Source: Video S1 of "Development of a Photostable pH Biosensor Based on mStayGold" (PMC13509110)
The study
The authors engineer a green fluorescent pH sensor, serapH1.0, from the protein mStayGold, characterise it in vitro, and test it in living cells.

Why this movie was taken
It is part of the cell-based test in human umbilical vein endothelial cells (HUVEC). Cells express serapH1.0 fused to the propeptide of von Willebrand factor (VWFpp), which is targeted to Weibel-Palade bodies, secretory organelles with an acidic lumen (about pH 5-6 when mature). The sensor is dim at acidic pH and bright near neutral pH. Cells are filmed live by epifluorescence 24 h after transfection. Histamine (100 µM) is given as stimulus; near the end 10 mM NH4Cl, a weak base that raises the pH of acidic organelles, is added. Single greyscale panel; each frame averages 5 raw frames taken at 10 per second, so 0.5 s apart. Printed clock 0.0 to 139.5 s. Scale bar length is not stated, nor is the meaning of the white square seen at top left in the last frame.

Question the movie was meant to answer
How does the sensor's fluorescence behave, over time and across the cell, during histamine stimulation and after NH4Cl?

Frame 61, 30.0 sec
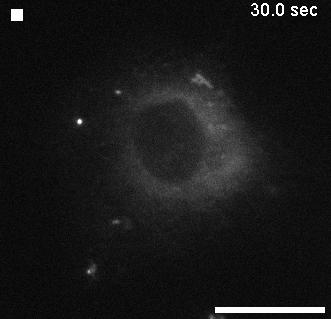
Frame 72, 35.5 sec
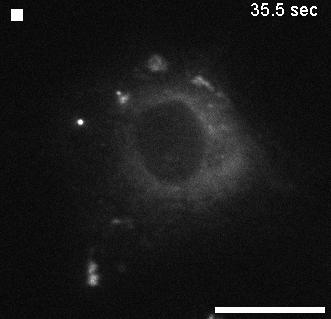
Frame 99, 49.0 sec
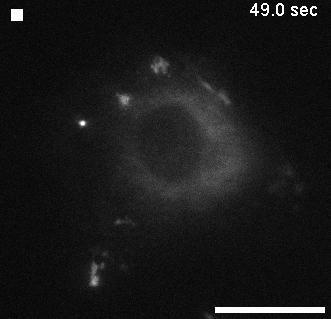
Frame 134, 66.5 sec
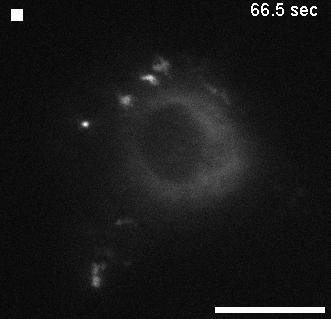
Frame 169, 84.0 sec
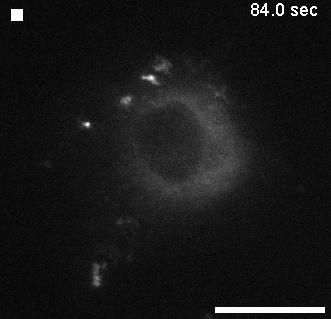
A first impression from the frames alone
Release sites fall on one nearly straight line, and later releases fill the gaps. The frames show five exposed-cargo sites almost in line by about 100 s: the compact spot, the 87.5 s patch, the older patch beside the nucleus, the bent site and the lobed clump. The first three to light (compact spot, older patch, clump) space out the line. The bent site (59.5 s) then opens in one gap and the 87.5 s release in the other. The earlier notes treat these as separate events. Inference: granules may be held along a shared track or membrane zone such as a junction, a stress fibre or a microtubule bundle, or an earlier fusion may make its neighbours more likely to fuse. The simplest alternative is that granules were already crowded there, since many closed granules appear in the same region after the probable NH4Cl addition.

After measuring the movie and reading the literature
Granule releases in a row, probably coincidental
Five of nine release sites in one endothelial cell lie almost on a straight line, but random picks from that cell's own granules give a line as straight about one time in five, and later releases are no nearer to earlier ones than granules that never fused.

What cannot be tested first: nothing that could line granules up (actin, microtubules, junctions) was labelled, there are three cells, and events were partly hand-curated.

Endothelial cells store von Willebrand factor in Weibel-Palade bodies. When one fuses with the surface its acidic interior is neutralised and the sensor lights up, so each flash marks a release site. The reader noticed five sites almost on one line, the last two filling gaps between the first three.

The line is real. Five of nine sites in this cell fit a straight line to 2.9 pixels over 101, about half a micrometre over 18, and the two late flashes (frames 121 and 176) fall in separate gaps. Drift and repeated frames are not the cause.

It is not clearly more than chance. Ammonium chloride later reveals 31 granules that did not fuse. Nine sites drawn at random from the combined map contain a line at least as straight in 21% of draws, though this test has only about 60% power at a scatter of 3 pixels. If the row must also be contiguous, chance falls to about 1%, but rises to 15% as the gap limit, chosen in hindsight, is loosened, and is 4-22% if draws favour the rim.

The gap filling rests on two events and has a one in ten chance under random order. The two sites lie no closer to earlier releases than granules that never fused (p=0.36), and the cell as a whole shows no such link. This speaks against one fusion provoking the next.

Of the other two cells, one has a visible row that chance gives 10-23% of the time and that lights without filling gaps; the other has none.

A weaker pattern is that releases tend to lie outside the retained granules: 6 of 9, 7 of 12 and 9 of 21 at onset positions. But the cells move before ammonium chloride. With sites tracked to that time it is 5, 7 and 8, with no cell below p=0.05 and a combined p of 0.03. It remains a trend.

The source paper counts and times releases; no spatial analysis was found in what I read, and its Figure 5 could not be opened. Granules aligned along actin fibres and anchored at the periphery are already described; cumulative fusion concerns touching membranes, not sites micrometres apart.

My reading: a real row in one cell, most likely chance alignment in a granule-rich zone. A shared fibre or margin is not excluded and its mechanism is untested.

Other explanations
1. A linear structure (stress fibre, microtubule bundle, junction or straight cell margin) holds granules in a row, about 20%. For: contiguous-chain p about 0.01 in 1 of 3 cells; a visible row in other3; WPBs aligned on actin fibres are reported. Against: global p=0.21, other3 row p=0.10-0.23, no row in other2, post-hoc limits. No structure was labelled.
2. An earlier fusion makes its neighbours fuse, about 4%. For: F adjoins A. Against: K and L no closer than unreleased granules, p=0.36; no positive space-time link in the main cell; 27-55 s delays after the preceding site in the row. Nearest-earlier p=0.07-0.15 in the other two cells is a trend only.
3. Imaging artefact, under 1%: discrete steps, no repeated frames, small drift.
4. For the outer-side trend: contraction, which removes significance in the main cell, or histamine-driven inward transport of unreleased granules (Rab46; shown at 10 min, not 2 min).

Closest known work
Nearest: PMC5338022 (opened): HUVEC WPBs aligned along actin fibres anchored to focal adhesions, which it calls exocytic hotspots. Same: granules in rows, proposed link to exocytosis. Differs: no release sequence in the passages read; zyxin knockdown did not significantly affect histamine secretion. Left as new: only a single-cell row of five releases, not significant globally.
PMC12222149 (opened): review; mature WPBs anchored at the periphery awaiting stimulus, so outer releases are expected.
PMC5558267 (opened): cumulative fusion means touching membranes, about 10% of fusing WPBs in control; close exit sites occur without it. Differs: sites here are about 4 um apart.
PMC6605797 (opened): histamine draws some WPBs inward over 10 min.
PMC9167223 (opened): tip-first fusion. PMC4760305 (opened): actin anchoring, microtubule movement. No release rows in the passages read.
PMC3843139 (opened): no match for spatial terms.

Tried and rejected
Outer-rim release as a firm finding: dropped to a trend after motion correction (0 of 3 cells p<0.05, combined 0.03). Automatic detection in other2 and other3 was flooded by frame-wide jumps (f23, f59), so a strict filter plus inspection was used; two other3 row sites were added by hand. The first other3 null had 25 and then 74 draws; replaced by up to 800. A local draw near the row gave p=0.002-0.011 but is circular, as the sector was chosen from the row. One-patch cross-correlation across NH4Cl failed. Choosing the chain test over the global test would be hindsight.

